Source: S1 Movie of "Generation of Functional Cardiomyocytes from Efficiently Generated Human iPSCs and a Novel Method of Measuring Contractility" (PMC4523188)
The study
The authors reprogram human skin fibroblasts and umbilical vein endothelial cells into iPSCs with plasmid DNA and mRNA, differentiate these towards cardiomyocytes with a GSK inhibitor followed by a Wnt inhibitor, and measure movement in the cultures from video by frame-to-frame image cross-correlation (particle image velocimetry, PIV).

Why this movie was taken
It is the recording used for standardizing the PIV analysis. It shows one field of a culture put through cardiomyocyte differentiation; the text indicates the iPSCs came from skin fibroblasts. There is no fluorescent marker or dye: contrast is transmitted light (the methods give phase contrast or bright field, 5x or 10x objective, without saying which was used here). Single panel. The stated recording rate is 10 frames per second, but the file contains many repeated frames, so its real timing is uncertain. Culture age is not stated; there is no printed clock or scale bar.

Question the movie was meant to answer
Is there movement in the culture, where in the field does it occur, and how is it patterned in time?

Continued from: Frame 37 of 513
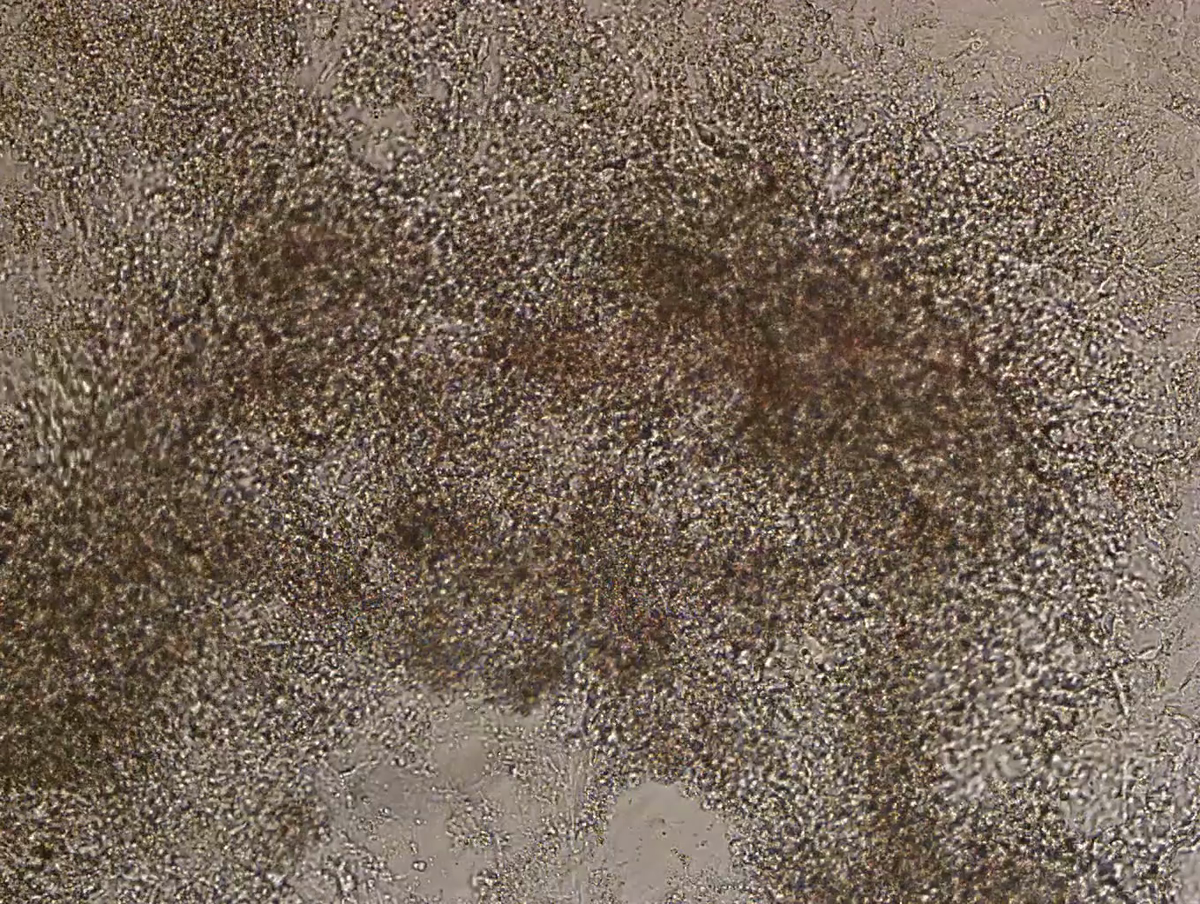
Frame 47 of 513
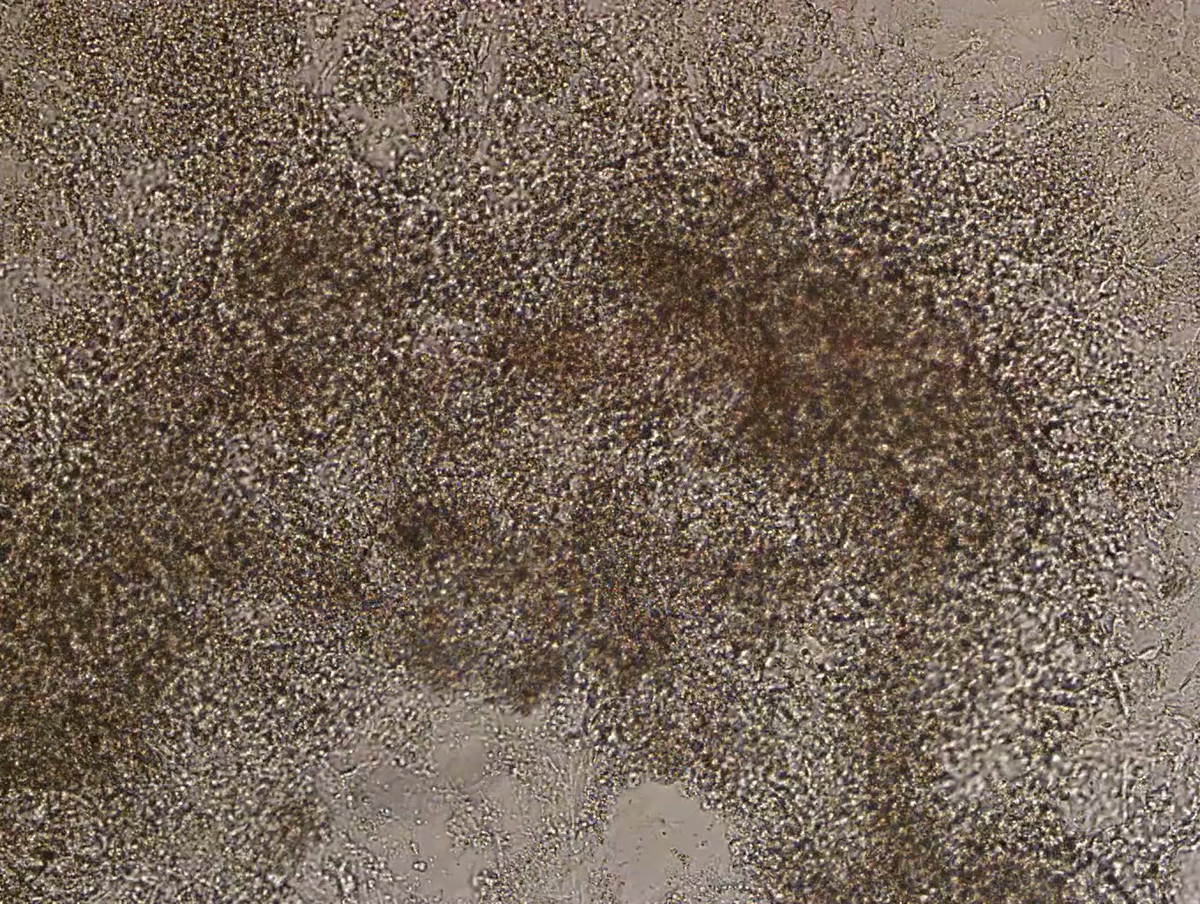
The culture has entered the predicted shared rest, with both contractile regions relaxed. Streaked cells along the opposite ridge's outer flank regained most of their granular outline by frame 39. By frame 40 they were nearly sharp, and neither ridge has moved clearly since. The opposite ridge was again the last to settle, as expected if its cardiomyocytes are activated later and finish relaxing later.

The cells have come back to where they lay before frame 27, whereas between the two movements they had been held closer to their ridges. So the cycle is one contraction, a short hold, a return and then diastole, with more than half the cycle spent at rest.

The bridging tissue, pulled first one way and then the other, has also returned to its place. Elastic recoil of the stretched sheet and its attachments would explain this, because nothing else visible pushes the cells outward.

The pacemaking cells are probably depolarizing toward threshold, unseen here. If the cycle is regular, the thick ridge should move first near frame 53.

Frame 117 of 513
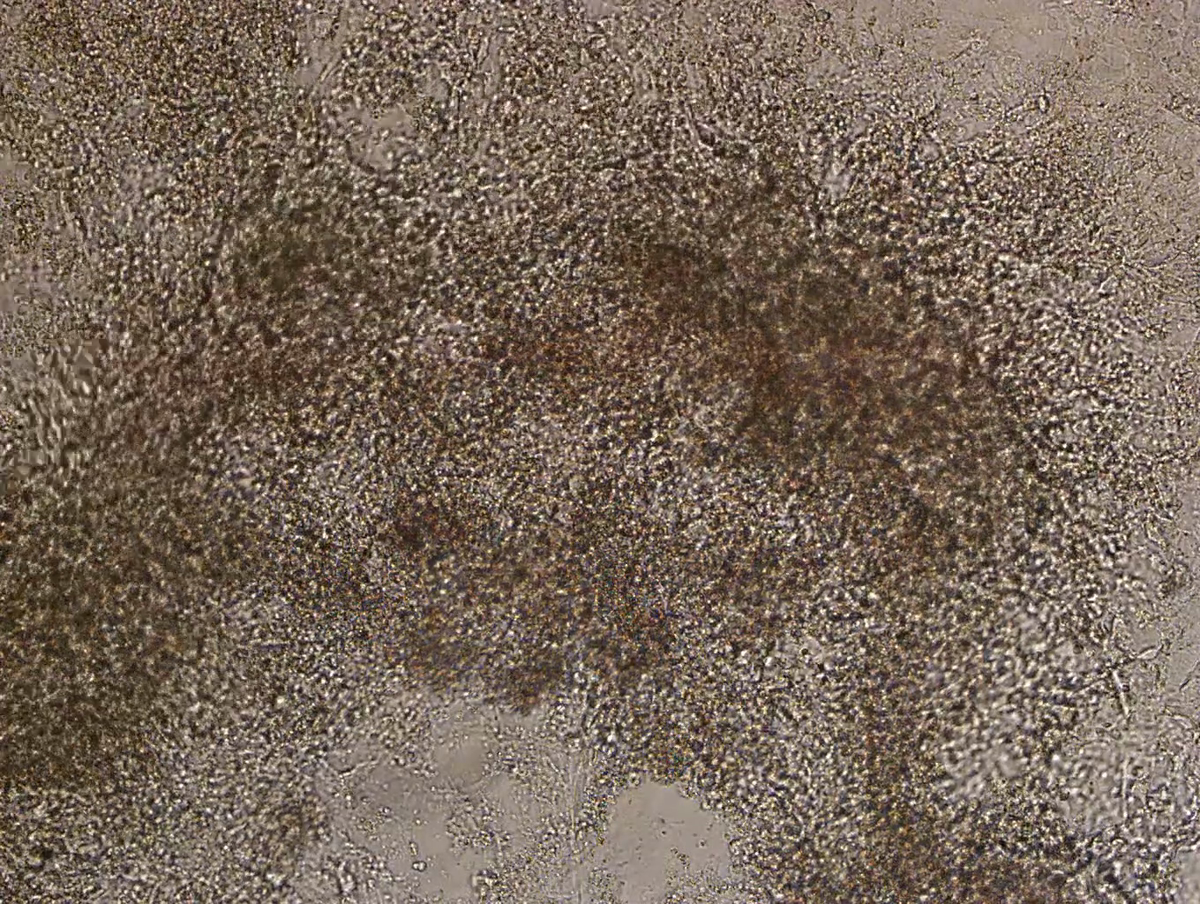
The culture is still beating with the same regional sequence, and its rhythm is steady. The thick ridge begins new contractions at frames 54, 81 and 107, each 26 or 27 frames after the last, and the opposite ridge follows every time by one to two frames. A delay that repeats this closely favours conduction from an earlier-activated area or a shared pacemaker over independent foci, whose delay would probably have drifted.

The latest beat shows the whole cycle. The thick ridge's margins move inward at 107, hold, and start back at 113; by 117 its flank is granular while the opposite ridge's outer flank smears on its return.

The opposite ridge's dense patch is darker and more compact at 111 and 114 than during rest, while the cells around it are displaced toward it. This supports held shortening, probably with calcium still keeping myosin engaged.

The gap borders are unchanged and the cells return to their places, so beating has not visibly remodelled or detached the sheet.

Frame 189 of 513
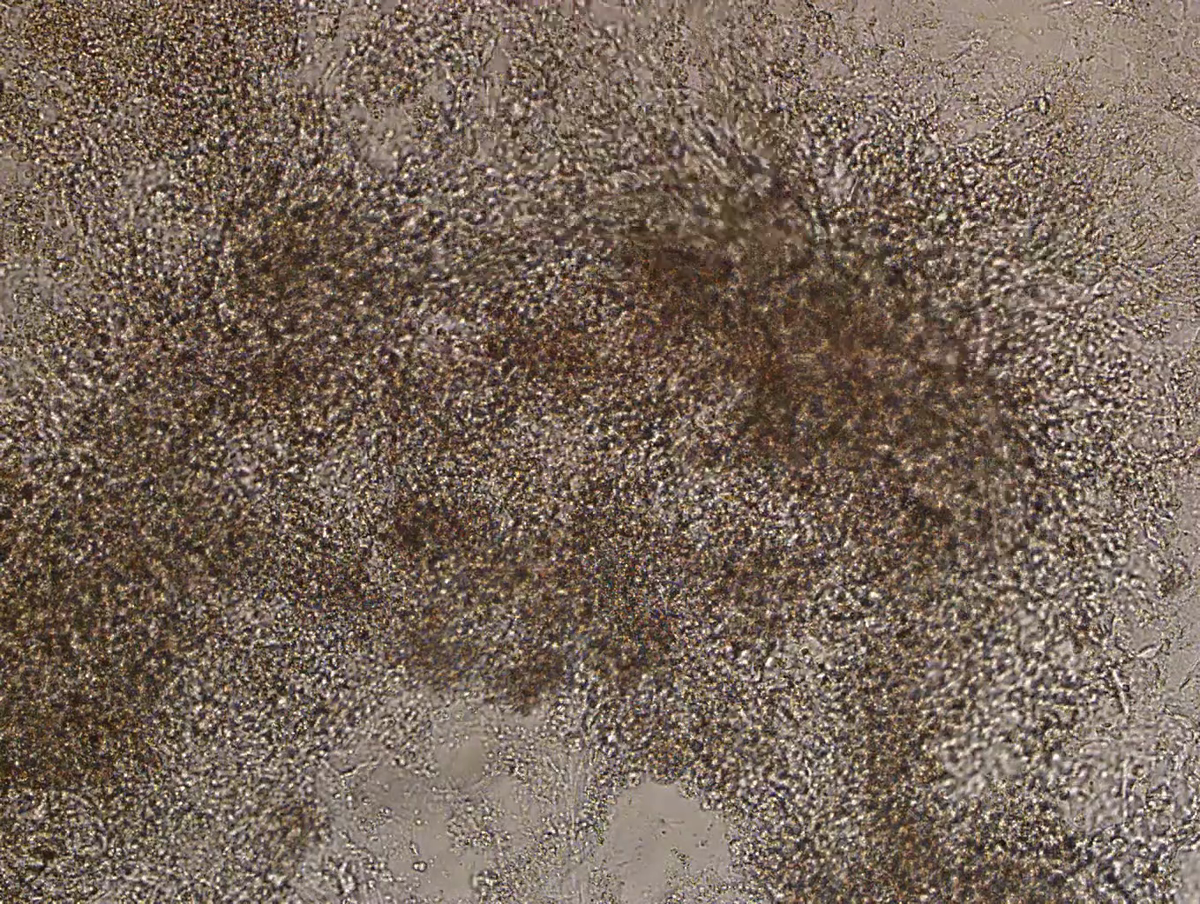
The culture keeps the same rhythm and regional order, so its pacemaking has not visibly drifted or failed. The thick ridge starts contractions at frames 135, 162 and 188, and is streaked along its flank at 189 while the opposite ridge remains granular. That is six beats after the one at frame 27, at an even spacing of about 27 frames.

The beat at 162 shows shortening and relaxation in the opposite ridge. Its surroundings smear strongly toward it at 163. At 166 and 169 its dense patch is sharper, darker and more compact, with cells on its outer flank held inward; by 173 they have largely returned and the patch has loosened, and it stays that way through 186. Cardiomyocytes that hold their shortening until calcium removal lets them relax would do this.

The persistent lag makes freely running independent foci less likely, though a shared pacemaker and conduction remain indistinguishable. Unchanged gap borders suggest the sheet stays anchored and recoils elastically.

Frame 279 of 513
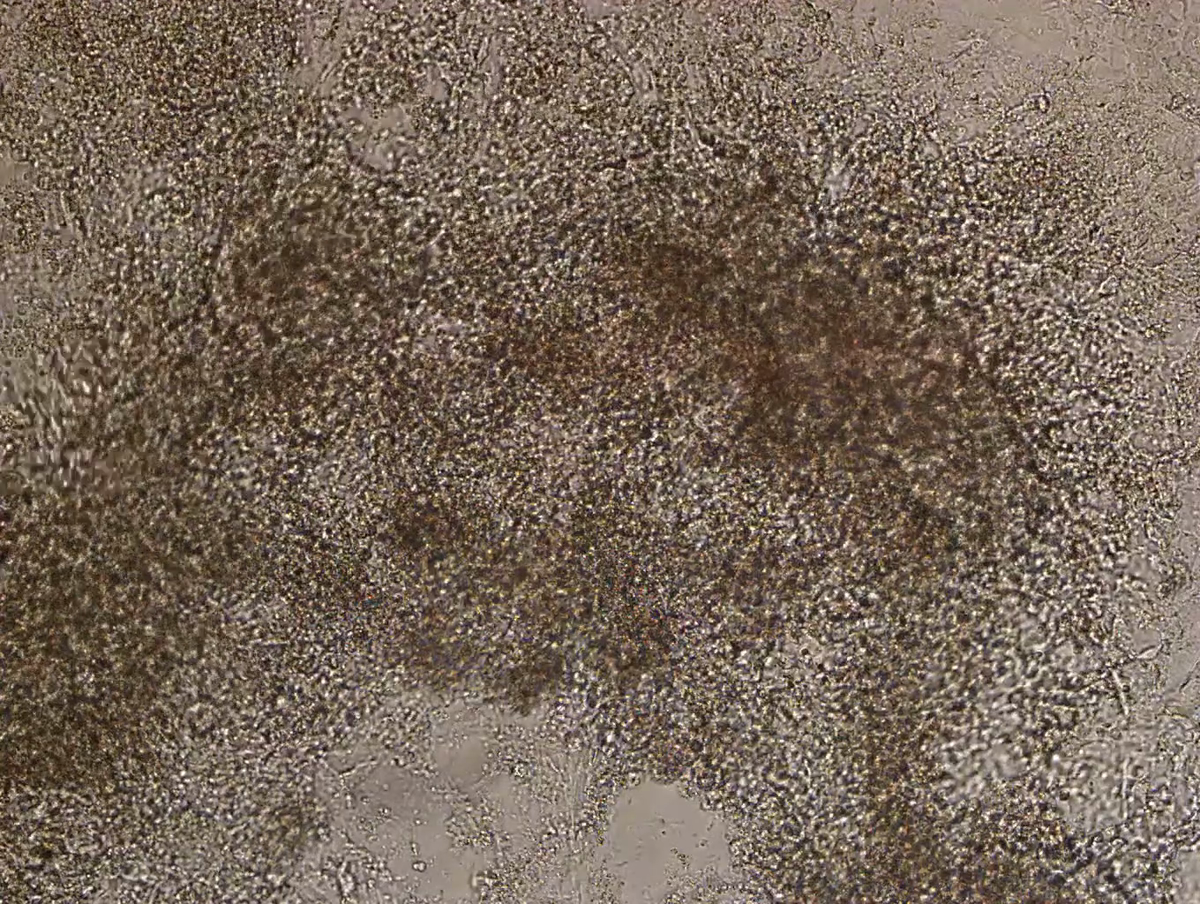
The culture's pacemaking has stayed steady and its two contractile regions remain linked in the same order. The thick ridge contracts at frames 215, 242 and 269, nine beats after the one at frame 27 with none missed. In the latest beat its flank and far edge are quiet at 266 and streaked inward at 269. The flank streaks again, more weakly, on its return at 276, and the opposite ridge's outer flank smears on its own return at 279, after the thick ridge has become granular.

The opposite ridge's patch is loose through the rest, compact and darker at 273 and 276 while its surroundings are held inward, then loosens as its flank recoils. The same inward shift, hold and return recur in each beat, so each is one contraction rather than two.

The excursions are as large as at the start, and the cells return to their resting places, so I see no sign of fatigue, detachment or lasting remodelling. Conduction and a shared pacemaker still cannot be separated.

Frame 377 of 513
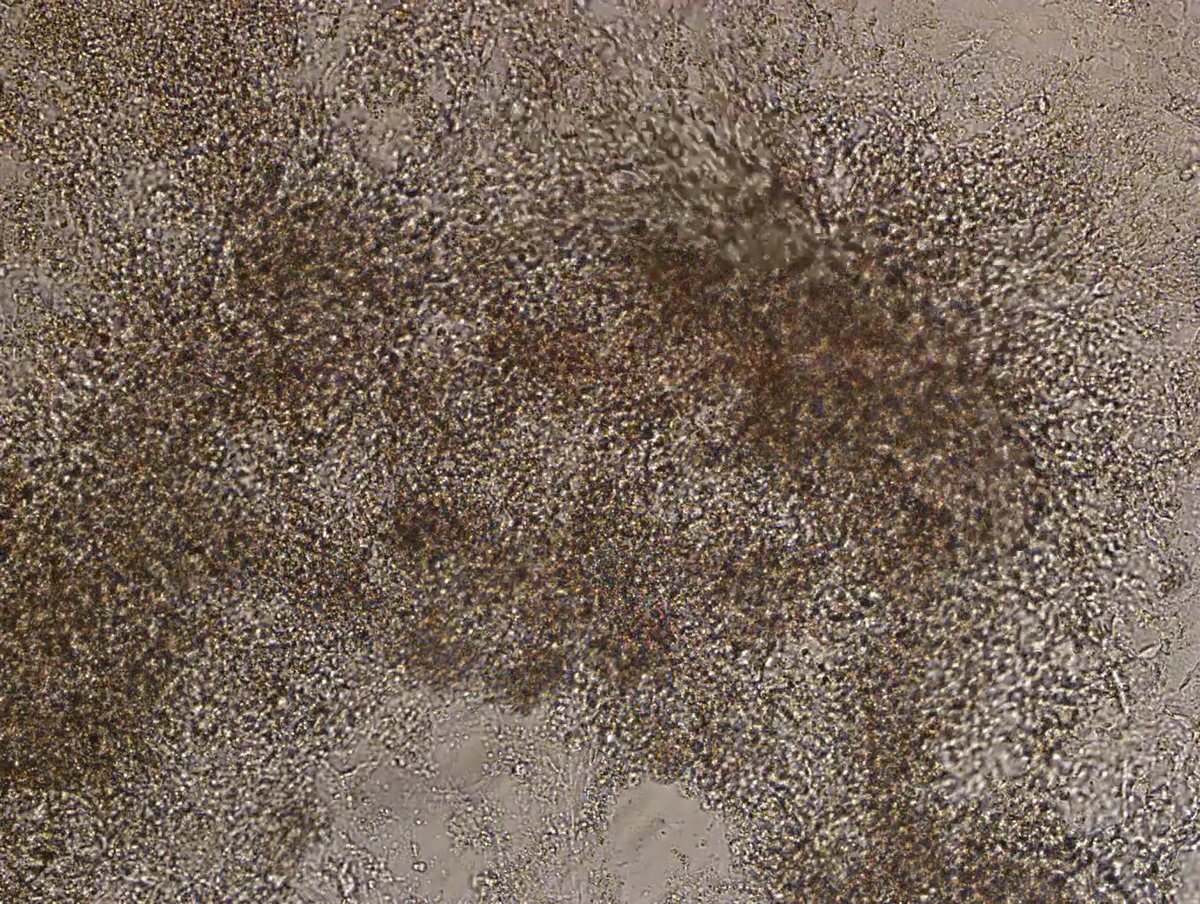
The culture's pacemaking remains steady, and the thick ridge still activates first. It contracts at frames 296, 323 and 350, and its flank is quiet at 374 and streaked at 377 while the opposite ridge is still granular. That onset falls 13 beats after the one at frame 27, at the same spacing of about 27 frames, so I see no sign of slowing or speeding.

The opposite ridge shows its own contractile centre in the preceding beat. At frame 351 cells smear in a fan converging on its dense patch, including on the side facing the thick ridge, which itself is largely granular. That side first gives slightly toward the thick ridge, then moves the other way, so passive drag would not readily explain it and cardiomyocytes probably shorten in the patch itself. The patch looks dark and compact at 354 and 357 and looser from 361, again fitting a brief hold before relaxation.

Resting cell arrangement and gap borders are unchanged, consistent with elastic recoil and no detachment. What links the ridges, conduction or a shared pacemaker, remains unresolved.

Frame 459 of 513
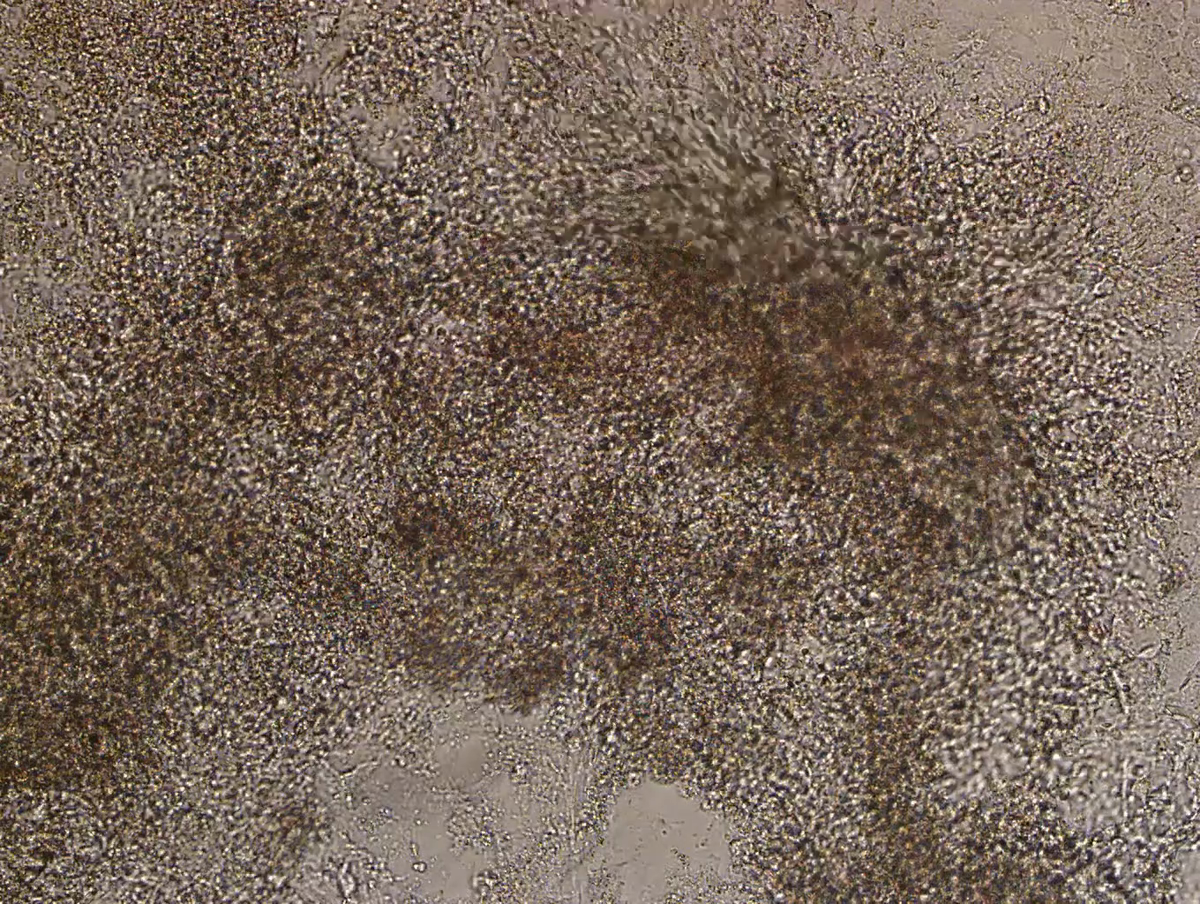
The culture has kept its beat and its regional order. The thick ridge contracts at frames 405 and 432, then is still at 456 and its flank streams toward the core at 459, 16 beats after the one at frame 27 with none missed. In iPSC-cardiomyocytes, very small inward-rectifier potassium current is common and leaves the membrane depolarized and prone to fire spontaneously. Which inward current drives it to threshold varies between preparations; one study found no functional pacemaker current, while another had reported it (PMC4315032). Such automaticity probably underlies the steady beat here.

One beat earlier, at 433, cells on both sides of the opposite ridge's patch smear toward it while the thick ridge is largely granular, again indicating local shortening. The patch is dark and compact at 436 and 439, and its surroundings flow back outward from about 440, leaving it looser by 443.

The lag between ridges shows no drift, so they are probably coupled. Cardiomyocytes can also be entrained by rhythmic stretch (PMC5797104), and the ridges do tug on each other here, so mechanical coupling remains possible alongside gap-junction conduction or a shared pacemaker. The resting tissue and gap borders look unchanged.

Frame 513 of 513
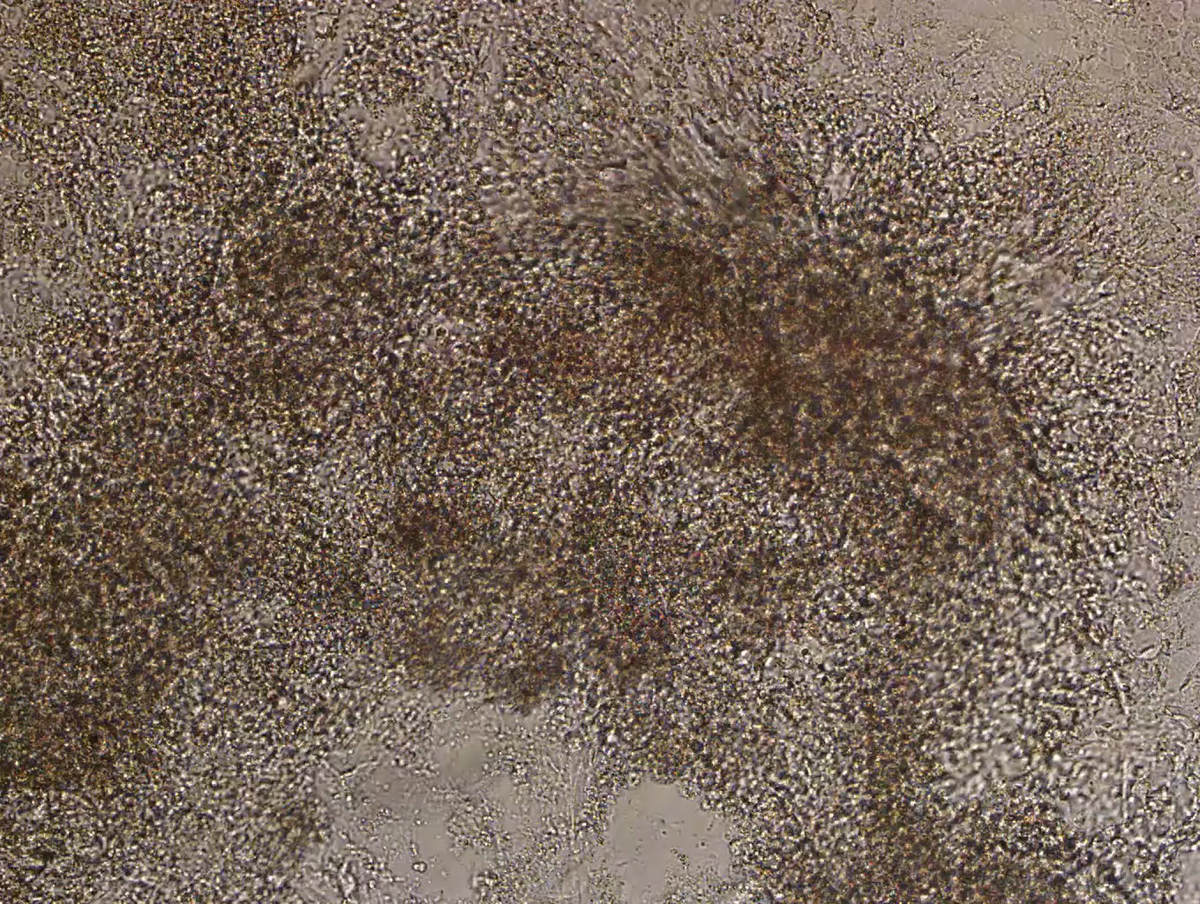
The culture is starting another beat as the recording ends, with the thick ridge still activating first. Its flank and far edge are quiet at frame 510 and streaked toward the core at 513, while the opposite ridge stays granular. That is 18 beats after the one at frame 27, at an even spacing of 27 frames, so pacemaking shows no sign of drift.

In the preceding beat, which began at 486, cells around the opposite ridge smear toward its patch at 487 while the thick ridge is largely sharp, again pointing to cardiomyocytes shortening locally. The patch is compact at 490 and 493. Its surroundings flow back from about 494 and are nearly home by 497, probably as calcium removal lets myosin release.

Movement is concentrated around two contractile regions with a fixed lag. The tissue bridging them along their upper sides is tugged first toward the thick ridge and then toward the opposite one, while the dense middle of the sheet hardly moves. The ridges are probably coupled, but motion alone cannot separate gap-junction conduction, mechanical entrainment or a shared pacemaker.

